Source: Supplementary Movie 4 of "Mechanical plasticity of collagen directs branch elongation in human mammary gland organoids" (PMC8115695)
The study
The authors embed single primary human basal mammary epithelial cells, from breast reduction tissue of healthy donors, in floating collagen type I gels. The cells grow into branched organoids, which are filmed live to study how the branches lengthen and how cells and the surrounding collagen interact.

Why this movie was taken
It is part of the description of how cells behave inside elongating branches, including at the branch tip. Nuclei are labelled with sirDNA, a live DNA dye, shown in grey; cell outlines and collagen are not labelled in this channel. No inhibitor treatment is mentioned for this movie. Single panel, live confocal imaging, one frame every 10 min, 26 frames, with a printed clock running from 0 to 250 min. Scale bar 30 µm. The organoid's exact age is not given. Tracer beads are embedded in the gel in some of the study's experiments; the text does not say whether the small spots outside the nuclei here are beads.

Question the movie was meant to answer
How do the individual cells in a growing branch move and how are they positioned relative to one another over a few hours?

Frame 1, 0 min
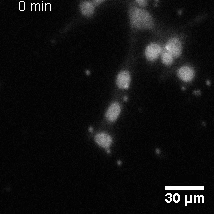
Human basal mammary cells are building branches into a collagen I gel, and two branches appear here, each probably extending from the organoid body beyond the upper edge. In this culture system, cells at the branch front are known to adhere to collagen through integrins and pull on it with actomyosin, while cadherin junctions hold followers to leaders. Traction can align fibres along the branch axis and ease further invasion. SirDNA shows only nuclei, so each nucleus stands in for its cell; junctions, most protrusions and matrix must be inferred. The movie asks whether cells keep their order and advance together, or move back and forth and swap places.

At the start, one branch is only one cell wide: three nuclei lie in single file, roughly 25 µm apart, the upper two elongated along the branch, as expected of cells stretched in a narrow tract. Faint dye haze between them suggests continuous cytoplasm. The neighbouring branch is more compact, with three nuclei crowded together, two overlapping in projection, and a rounder one alone ahead, probably near the tip. Away from both branches, another cell at the edge of the body already sends a thin, faint process into the gel. All these nuclei look like interphase, with no condensed mitotic chromosomes. The small spots outside them resemble the tracer beads embedded in the gel in this study, though debris is possible; if beads, their shifts would report matrix deformation. One frame cannot reveal direction or speed.

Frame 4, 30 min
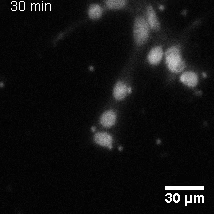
The follower cells advance outward while the tip cell holds its place, so the single-file branch shortens its spacing instead of lengthening. Its rear nucleus moves about 9 µm outward and the middle one about 6 µm, mostly after the first 10 min, while the front nucleus barely shifts. The front gap closes from roughly 23 to 16 µm, and the middle nucleus rounds up, probably because its cell is less stretched.

Meanwhile the spot ahead of the tip is drawn about 11 µm back toward it, and another deeper in the gel also moves toward the organoid. A spot beside the file slips backward as the rear nucleus passes it. If these are matrix-bound beads, the cells are pulling collagen inward as followers crawl forward, consistent with integrin and actomyosin traction.

In the neighbouring branch, the overlapping pair pivots, and one nucleus apparently slides past its partner toward the leading cell, an early hint of local rearrangement. Elongated nuclei also move outward at the base.

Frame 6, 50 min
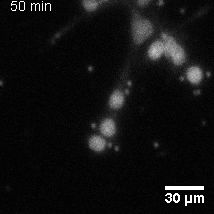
Cells in the same organoid now move in opposite directions, so this is not a uniform advance. In the single-file branch, the followers keep crawling outward, about 7 µm each in 20 min. The tip cell, nearly stationary before, is displaced about 6 µm, partly sideways, as the middle nucleus closes in diagonally behind it. The follower may be pushing it aside, or it may be moving to a new hold on the collagen; without outlines I can't tell.

In the neighbouring branch, the leader shifts about 5 µm, mostly across the branch rather than along it, and rounds up, while the crowded trio retreats toward the base and its overlapping pair resolves into two nuclei in line. The gap behind the leader widens only slightly, so the leader and its followers remain close, as coupled cells would.

Nuclei at the base also withdraw toward the body, reversing their earlier outward movement. Spots beside the file slip backward as its cells advance. If bound to collagen, they fit rearward traction.

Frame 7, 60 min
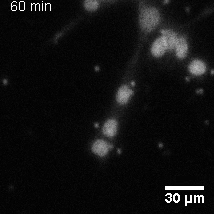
The single-file branch now lengthens from within: its tip cell moves outward, the middle cell nearly holds, and the rear cell reverses toward the base. Because most spots shift the same way, probably as the gel or field drifts, I rely on spacing: the rear-middle gap grows from about 23 to 28 µm and the middle-tip gap from about 14 to 17 µm. The tip cell realigns ahead of its follower, and the cells keep their order. The 50 min retreat at the base strengthens, with the large basal nucleus withdrawing about 9 µm, so the cells probably share tension through junctions as the tip holds collagen.

In the neighbouring branch, the leader joins the retreat, moving back about 5 µm with the crowded cells and keeping its roughly 20 µm spacing, which suggests coupling. The trio bends into an arch as its inner nucleus withdraws most. Spots beside the rear nucleus do not follow its full retreat, so that cell is moving past its surroundings.

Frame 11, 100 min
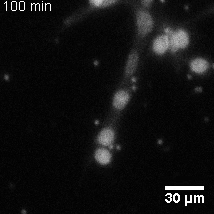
A fresh cell now feeds into the single-file branch, which lengthens again as a whole. After the followers' brief pullback, the tip cell moves first, opening its gap to about 20 µm by 80 min. Rear and middle cells then surge outward, mostly between 80 and 90 min, closing that gap to 15 µm. This tip-then-follower rhythm suggests cells linked by junctions and moving in turns, with order kept.

From beside the basal nucleus emerges a slender, dim nucleus about 20 µm long, gliding roughly 10 µm in the last 10 min. It is probably squeezed within the narrow tract; no condensed chromosomes suggest a division. Most spots shift slightly toward the body while these cells advance, so drift does not explain the advance, and rearward traction remains plausible.

In the neighbouring branch, the trio's arch collapses into two visible outlines, probably because one nucleus slides over or under the outer one. The leader holds nearly still, its gap widening to about 25 µm.

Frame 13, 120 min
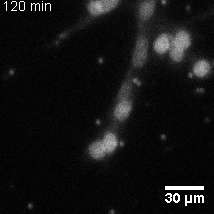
Cells from the base now stream into the single-file branch faster than its tip advances, so the file compresses. The slender nucleus glides about 20 µm and docks behind the rear one. The large basal nucleus follows, about 22 µm in 20 min, stretching from roughly 19 to 25 µm as if squeezed through the tract, with another nucleus behind it. The rear and middle nuclei advance only 8 and 5 µm. The tip nucleus instead swings sideways and slightly back, about 6 µm, so the line joining it to the middle nucleus turns by nearly 50° and their spacing falls from about 15 to 12 µm. Follower crowding may displace it, or its cell may be reorienting; the tip nucleus is still slightly ahead.

Spots shift unevenly, mostly a few µm toward the organoid but hardly beside the neighbouring leader, so uniform drift alone cannot explain them; matrix traction could.

In the neighbouring branch, the hidden third nucleus re-emerges on the outer side, supporting sliding past a partner.

At the base, the thin process another cell has held in the gel since the start reaches about 6 µm farther and straightens, while its nucleus edges outward behind it, possibly starting a new branch.

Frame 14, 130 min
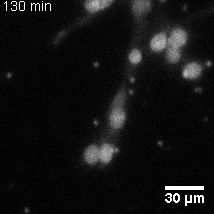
The follower draws level with the leader: the middle cell moves about 9 µm, nearly straight outward, and comes to lie beside the former tip cell, which moves about 6 µm, partly sideways. With the nuclei now side by side about 11 µm apart, the strict single-file order is breaking, probably the start of leader exchange. Most spots around this branch also shift 2-5 µm outward, so part of the advance is carried by the gel, which may be relaxing or drifting.

Behind them, the incoming basal cell stops being squeezed along the tract and rounds up: its nucleus shrinks from about 25 µm long to 10-11 µm across and brightens, shifting only some 6 µm outward. Its summed dye signal hardly changes, so the same material has probably become more compact, through elastic recoil, turning end-on, or two nuclei sliding into overlap, rather than an extra nucleus entering focus. Mitotic entry is unlikely, because no chromosome plate is visible and it is no brighter than the interphase nuclei at the tip. The nucleus behind it does not follow, so that gap opens and inflow pauses.

In the neighbouring branch, the leader slides about 7 µm toward the single-file branch, more than nearby spots, while the overlapping pair separates slightly.

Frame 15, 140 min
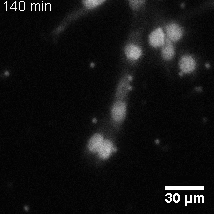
The leader exchange at the tip goes ahead while both branches pull back toward the organoid body, reversing the outward phase seen at 130 min. The former tip cell falls back about 10 µm, while the follower that had drawn level slips only about 3 µm and now leads, probably holding collagen better. The nuclei look alike, but the opposite assignment would need both to jump 11-12 µm across each other in 10 min, and the new leader keeps the brighter signal and the flanking spot of the former follower. So the exchange is probable, though not proven.

In the file, the rear cell retreats about 5 µm and the slender nucleus behind it about 7 µm, sliding past two adjacent spots. In the neighbouring branch, the trio withdraws 4-5 µm and the leader about 6 µm. Most spots shift only about 2-3 µm and not all toward the body, so drift explains only part of this. Actomyosin contraction transmitted through junctions, or partial loss of grip, is more likely. In other branches of such organoids, fast stalk cells jam against slower tip cells and then reverse (PMC10903482), which fits the crowding before this retreat.

The rounded basal nucleus re-expands to roughly 13 µm without visible condensed chromosomes, which weakens the mitotic reading. Its summed signal also rises by about 60%, as a second nucleus overlapping it, or a shift into focus, would do.

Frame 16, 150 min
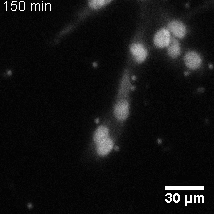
The tip pair returns to a file with its order reversed: the former follower now sits in front and the former tip cell behind it. The line joining the two nuclei has kept turning in one sense since 100 min, by no more than about 45° per frame, with their centres 9-10 µm apart through this last step, as if the cells rolled around each other while a junction held. This steady rotation strengthens the case for a real leader exchange, although outlines are not visible. Nearly all spots share a sideways shift of about 2 µm, best read as drift. Relative to them, the former tip cell retreats another 6 µm, while the new leader moves about 3 µm, partly sideways, into the leading position.

The pullback slows elsewhere: the rear nucleus slips only 1-2 µm, and the neighbouring leader about 3-5 µm, away from a spot it had touched. The nucleus behind the rounded basal one leaves view, probably retreating into the body, so inflow stays paused.

That basal nucleus elongates obliquely, still with smooth chromatin, further weakening the mitotic reading. Beside it, the other basal cell's process straightens as its nucleus shifts, consistent with tension against an anchored end.

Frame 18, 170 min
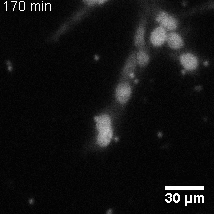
The single-file branch retracts more strongly, with the rear cells giving way most while its new leader stays with the local collagen. The rear nucleus withdraws about 13 µm and the slender one about as far, against 2-8 µm for most spots, so drift or inward-pulled gel explains only part of this. The leading nucleus retreats about 7 µm, much like the spot beside it, consistent with anchorage. The former tip cell, now its follower, moves about 9 µm and stays packed against it, their spacing changing little, from 10 to 11 µm. The front pair therefore holds together while the file behind shortens, as contraction among the stalk cells would do.

The single bright basal outline lengthens by 160 min, then resolves into two dimmer, smooth nuclei about 17 µm apart. Its summed dye signal had doubled between 130 and 150 min, so two nuclei were probably overlapping, although a passing shift in focus could contribute. Division seems unlikely without condensed chromosomes, though a deeply constricted nucleus remains possible. The outer of the two now meets the retreating slender nucleus.

In the neighbouring branch, the trio repacks as its innermost nucleus withdraws about 10 µm, while the leader shifts roughly with nearby spots.

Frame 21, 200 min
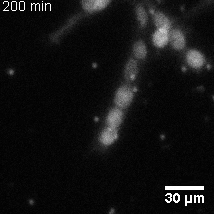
The cells of the single-file branch pull together into a tighter chain while its new tip cell nearly holds its place. The displaced former tip cell abruptly shifts about 8 µm back and sideways into line in the last 10 min, away from an almost stationary spot, so drift cannot explain it. Its gap to the rear nucleus closes from about 27 to 18 µm, whereas the leading nucleus ends only about 3 µm away from its 170 min position. The former leader is thus being drawn into the stalk; probably it lost its hold on collagen and contracted along a junction with the cell behind. A spot beside the rear cell moves about 5 µm outward meanwhile, so rearward traction is not uniform.

The rear and slender cells advance about 4 µm, but spots near the base also move outward 4-6 µm, so the gel may carry them. The inner basal cell retreats about 15 µm against that shift, opening its gap to about 26 µm: this firmly supports two separate cells and makes one constricted nucleus unlikely. Its outer partner lines up behind the slender one.

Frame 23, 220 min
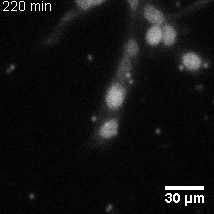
The former tip cell gives way backward and packs against the cell behind it, while the new leader largely keeps its hold. It recedes about 7 µm by 210 min and continues back, until it and the rear nucleus form one bright, smooth outline about 20 µm long. The summed dye signal of this outline is about twice that of a single nucleus, so two nuclei are overlapping rather than one having left focus. Which of the two lies in front can no longer be told. The gap behind the leader grows from about 16 to 25 µm, as contraction along the file would do. The leader itself retreats only about 5 µm, similar to the 2-7 µm inward shift of most spots, so gel movement or drift may carry it. Two spots beside the slender nucleus converge from about 11 to 6 µm, hinting at local matrix compaction.

In the neighbouring branch, the trio edges outward, then withdraws 5-7 µm, stretching its gap to the leader to about 26 µm. The inner basal cell also retreats, trailing a faint strand that suggests continued attachment to the file.

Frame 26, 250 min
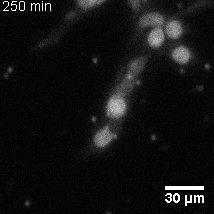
The single-file branch advances again, and this time the push starts at the rear. The outer basal cell moves first, between 230 and 240 min, and the cells ahead of it surge mainly in the last 10 min. It travels about 15 µm overall, against about 8 µm for the overlapping pair of nuclei and the leader, so the file compacts while the leader's 25 µm gap persists. Nearby spots shift unevenly, roughly 1-6 µm, so moving gel carries part of this. The two spots beside the slender nucleus separate again to about 8 µm, weakening the earlier matrix-compaction hint.

In the neighbouring branch, the leader retreats about 9 µm from its two nearly stationary flanking spots, probably losing grip while staying coupled to followers. The trio rearranges, and its innermost nucleus bends. The other basal cell's process lengthens about 8 µm.

Overall, the cells move in alternating, partly coupled bursts and exchange places. The cell that began as second in the file has probably taken the lead, some 20 µm ahead of where it started, while the original tip cell has dropped back into the stalk. The leading position itself ends almost where it began.

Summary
Basal mammary cells extend branches into collagen as loosely ordered chains. They probably grip fibres through integrins, pull with actomyosin and transmit force through junctions; only nuclei and faint dye haze are visible.

At 0 min, three cells form a single file beside a more compact neighbouring branch. Followers close up behind a nearly stationary tip (30-50 min), part of the file pulls back (60 min), then the cells advance by turns (60-100 min). Between 100 and 120 min, further cells squeeze in from the base. At the tip, the follower draws level with the leader (130 min) and the two nuclei turn around each other, so that by 150 min the follower leads.

Both branches retract meanwhile (140-170 min), the rear of the file most. The former tip cell then falls back and packs over the cell behind it (200-220 min). A rear-started advance follows (230-250 min).

The file gains probably two cells, without visible mitosis, while its leading nucleus ends almost where the first tip nucleus began. Nearby spots, probably tracer beads, end mostly 4-14 µm closer to the organoid, and one originally ahead of the tip about 20 µm closer.

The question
The movie shows that branch cells do not advance steadily as a fixed chain, and that a stalk cell probably replaces the leader. The line between the two tip nuclei turns about 150° in one sense from 100 to 150 min, never more than about 45° per frame. The original second cell ends some 20 µm outward of its start, while the original tip cell ends in the stalk.

Cells also move back and forth in bursts of roughly 5-20 µm, often with neighbours but not in step, and their spacing opens and closes (50-100, 170 and 250 min). In other branches of such organoids, stalk cells migrate back and forth, reversing about every 108 min on average, after jamming against slower tip cells (PMC10903482). The crowding at 120-130 min and the retreat at 140 min fit this. Cells join from behind (100-120 min), and the neighbouring trio repacks (60, 130, 170 and 250 min).

Nuclei look alike and touch during the exchange, so continuity supports it without proving it. Without outlines, a 3D view or a confirmed gel reference, contacts, the cause of the exchange and true migration remain uncertain.

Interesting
1. The leading position stays almost fixed while its occupant changes and spots approach the organoid by unequal distances (0 versus 250 min). Leadership may go to whichever cell holds collagen best, while cells crawl outward on collagen they reel in, so tip position alone would underestimate migration. Confidence is good for the exchange, moderate for uneven inward displacement, low for the cause. Membrane-labelled mosaic cells, labelled collagen and blebbistatin would test it.

2. Entering nuclei become slender, and one basal nucleus stretches to about 25 µm (100-120 min). The tract may confine them and make nuclear deformability limit recruitment. Elongation is clear; confinement is a guess, and overlap could exaggerate length. 3D imaging with a membrane label, and altered lamin A/C levels, would test this.

3. A process projects from a basal cell well ahead of its nucleus throughout, and lengthens during the movie, most clearly by 120 min and again at 240-250 min. It may be a pioneer protrusion that precedes a new branch. I am fairly sure of the process, unsure of its fate, since no nucleus enters it. Longer filming with F-actin and collagen labels, or laser-cutting the process, would test this.

